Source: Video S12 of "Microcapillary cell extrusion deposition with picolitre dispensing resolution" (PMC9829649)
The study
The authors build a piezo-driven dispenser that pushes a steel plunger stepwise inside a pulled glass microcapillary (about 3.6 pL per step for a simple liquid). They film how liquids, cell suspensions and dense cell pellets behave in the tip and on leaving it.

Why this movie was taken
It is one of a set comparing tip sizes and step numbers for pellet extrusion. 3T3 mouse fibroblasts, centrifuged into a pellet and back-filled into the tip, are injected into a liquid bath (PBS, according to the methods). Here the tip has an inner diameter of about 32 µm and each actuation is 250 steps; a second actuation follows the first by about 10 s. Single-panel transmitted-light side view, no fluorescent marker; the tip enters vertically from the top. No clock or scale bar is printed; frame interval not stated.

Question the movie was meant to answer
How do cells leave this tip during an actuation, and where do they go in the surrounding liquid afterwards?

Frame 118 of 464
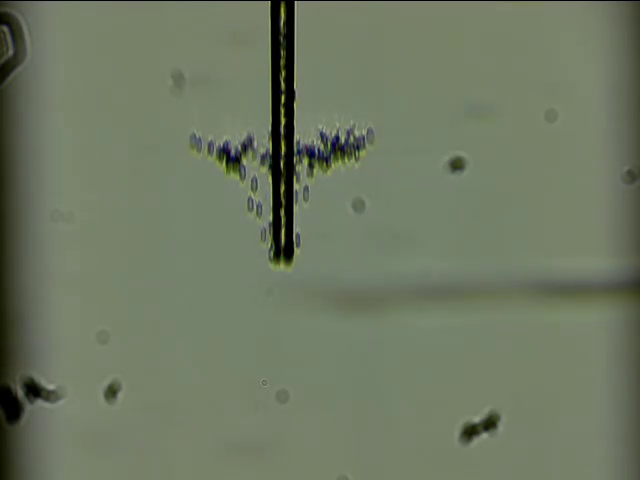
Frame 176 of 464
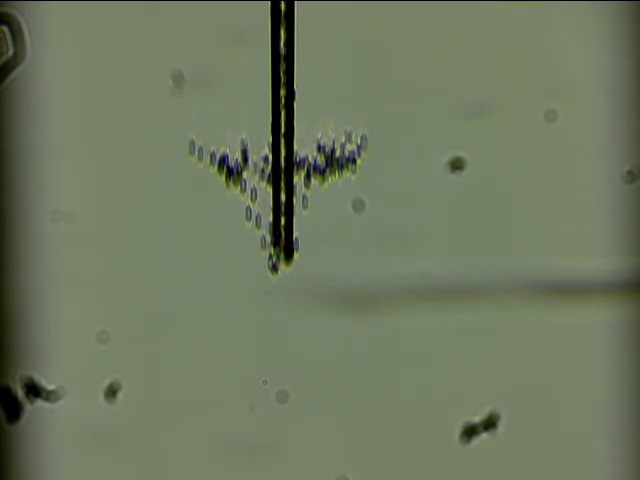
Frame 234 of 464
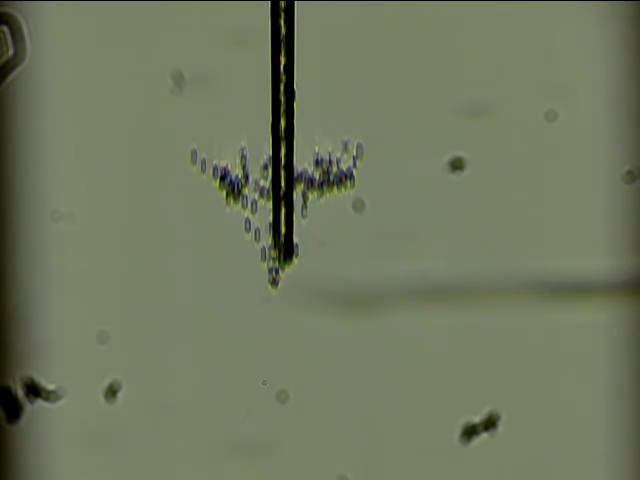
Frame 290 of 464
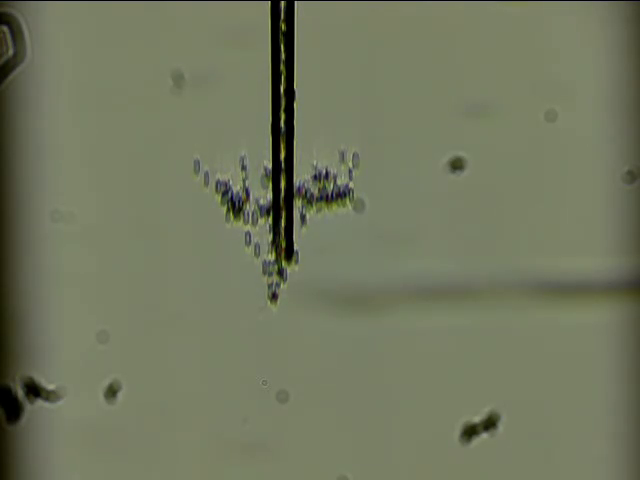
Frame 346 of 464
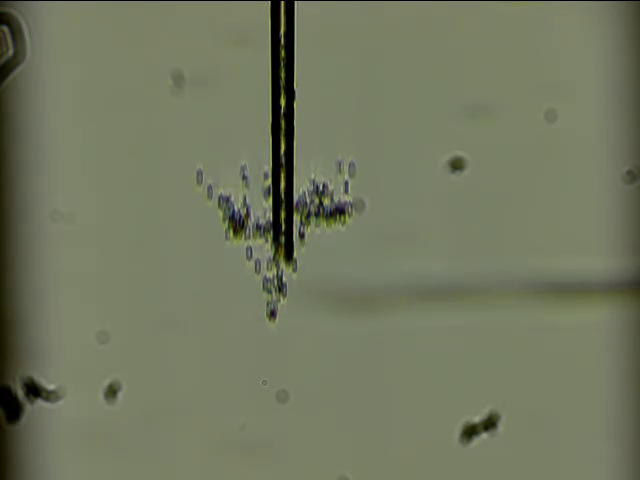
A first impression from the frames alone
The drive lifts cells up around the glass; no cell is seen driven downward from the tip. Seen: in both bursts cells appear around the rim, rise outside the shaft and spread outward. In the second, cells already below the opening are drawn up to the rim until the bath beneath is empty (393-400). A plunger jet, or a synthetic jet from pulsed ejection, should push those cells away. Flow starts and stops with the blurred glass edges, so streaming from the vibrating glass is likely. Inference: if bursts are about 10 s apart, 250 steps in 15-16 frames is roughly 500 steps per second. In water at that rate the oscillatory viscous layer is a few tens of micrometres, comparable with the tip radius. Streaming direction can depend on that ratio and on axial versus lateral shaking, which might explain a direction opposite to the jets usually reported from sharp vibrating tips. For dispensing, cells would be carried away from a target below the tip.

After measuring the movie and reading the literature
Dispensing drive lifts cells up around the tip
While this dispenser is driven, cells leaving or hanging below its fine glass tip are swept up and outward around it, as the paper already reports; stirring by the shaking glass is a likely but untested cause.

First, what counts against the mechanism: it was not tested, since no movie drives a sealed tip, and the nearest check came out the wrong way. In the 22 µm movie, tracked cells below the tip moved down in every bin, and close to the axis faster with the drive on (1.62 against 0.80 px/frame).

The observation itself stands. In 2 of 2 actuations of the 32 µm tip, cells appear at the rim, climb outside the glass and spread. The glass edges blur for 15 and 16 frames. Between bursts cells sink at about 0.3 px per frame. In the one burst that began with cells hanging below the opening, they reversed, rose at 15-19 px per frame and passed around the rim, leaving the liquid below empty by frame 399. No cell is seen driven downward, beyond a few pixels that could hide at the rim. Motion is not perfectly locked to the blur: the lower cells start one or two frames late, and the cloud still moves for about ten frames afterwards.

The paper already reports this. Its text describes cells lifted in a vortex pattern and sedimented cells lifted again at the second actuation; Fig. 6d and 6f plot it and Fig. 7 sketches it. It calls the exit jet-like and turbulent, and the passages read do not mention the vibrating glass.

Streaming from the glass remains the best account, at about 65%. Cells below come toward the opening rather than away. The nominal dispensing flow (inference, from 3.6 pL per step and about 500 steps per second) would move them by only micrometres per second, against roughly 1-2 mm per second. In the 22 µm movie, the 1 bath cell tracked before visible ejection turns upward some frames into the drive, falls in the gap and rises at the next drive; its later path was followed by eye only, and it also drifts sideways with the drive off.

The direction is compatible with theory: below a Womersley number of 6.08, liquid approaches an oscillating cylinder along the oscillation axis, and this tip is near 1.9 if the assumed rate is right. Sharp edges do the reverse. But the blur is at least partly lateral, the axis is unresolved, and a tip is not a cylinder. The reader's layer argument is plausible, not shown.

So the phenomenon is in the source paper; what remains is an untested mechanism from known physics. Beads with a sealed but driven tip would decide it.

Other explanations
1. Ejection jet curling into a vortex (the paper's wording), about 13%. For: cells emerge during the drive; pressure release from a compressed pellet could exceed nominal flow; downward tracks in MOESM6. Against: cells below are pulled up in 1 of 1 burst, no downward jet seen.
2. Suction into the bore, about 2%. Against: cells go outside the glass and the cloud grows (3373 to 6796 px).
3. Buoyancy or thermal convection, about 3%. For: sideways drift with drive off in MOESM6. Against: cells sink between bursts; the fast lift needs the drive.
4. Rebound from an unseen floor, about 3%. Against: no downward cell motion seen.
5. Another drive-linked flow, such as whole-bath or whole-holder motion, about 14%. For: motion decays over about 10 frames after the blur. Not excluded: no tracers far from the tip in this movie.

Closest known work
PMC9829649 (opened, source; nearest): same lift and second-burst pickup; differs only in calling it jet-like and turbulent. What is left as new is the untested streaming reading and the remark that no downward jet is visible.
PMC10191390 (opened, passages): oscillating flow past cylinders; flow toward a cylinder along the oscillation axis below M=6.08. Same physics; differs in geometry (infinite cylinder) and no dispensing.
PMC7345500 (opened, passages): sharp-edge streaming at 500-3500 Hz, central jet away from the tip with two vortices. Similar frequency; opposite direction, wedge geometry.
PMC6316184, PMC10301781, PMC10534619 (search results only, not opened): streaming at a vibrated micro-pillar, and vibrating capillaries for pumping or exfoliation.

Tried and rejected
Upward flow below the tip in MOESM6: not found. Below-tip medians are downward in every bin, on and off: on/off 1.62/0.80 (r<60), 1.46/1.09 (60-150), 1.51/1.22 px/frame (far). Upward fractions are 0.01/0.04, 0.09/0.01 and 0.06/0.03. Beside the tip, medians are also downward (on 0.49-0.60, off 0.61-0.99); only the upward fraction rises (0.02 to 0.32 at r<60, 0.02 to 0.21 at 60-150, 0.00 to 0.11 far).
A split by height, burst and cell identity is the missing follow-up; not run, as the last call was kept for filing.
Axial versus lateral shaking from blur: inconclusive.
MOESM3 as a drive-on control: no blur, but thick black shaft and unknown stepping times, so weak.
MOESM4: 'blur' runs reflect tip travel; median 0.51 px/frame down, but 15% of 631 steps point up, probably matching noise.
MOESM15: no blur, drive state unknown, so no clean negative.

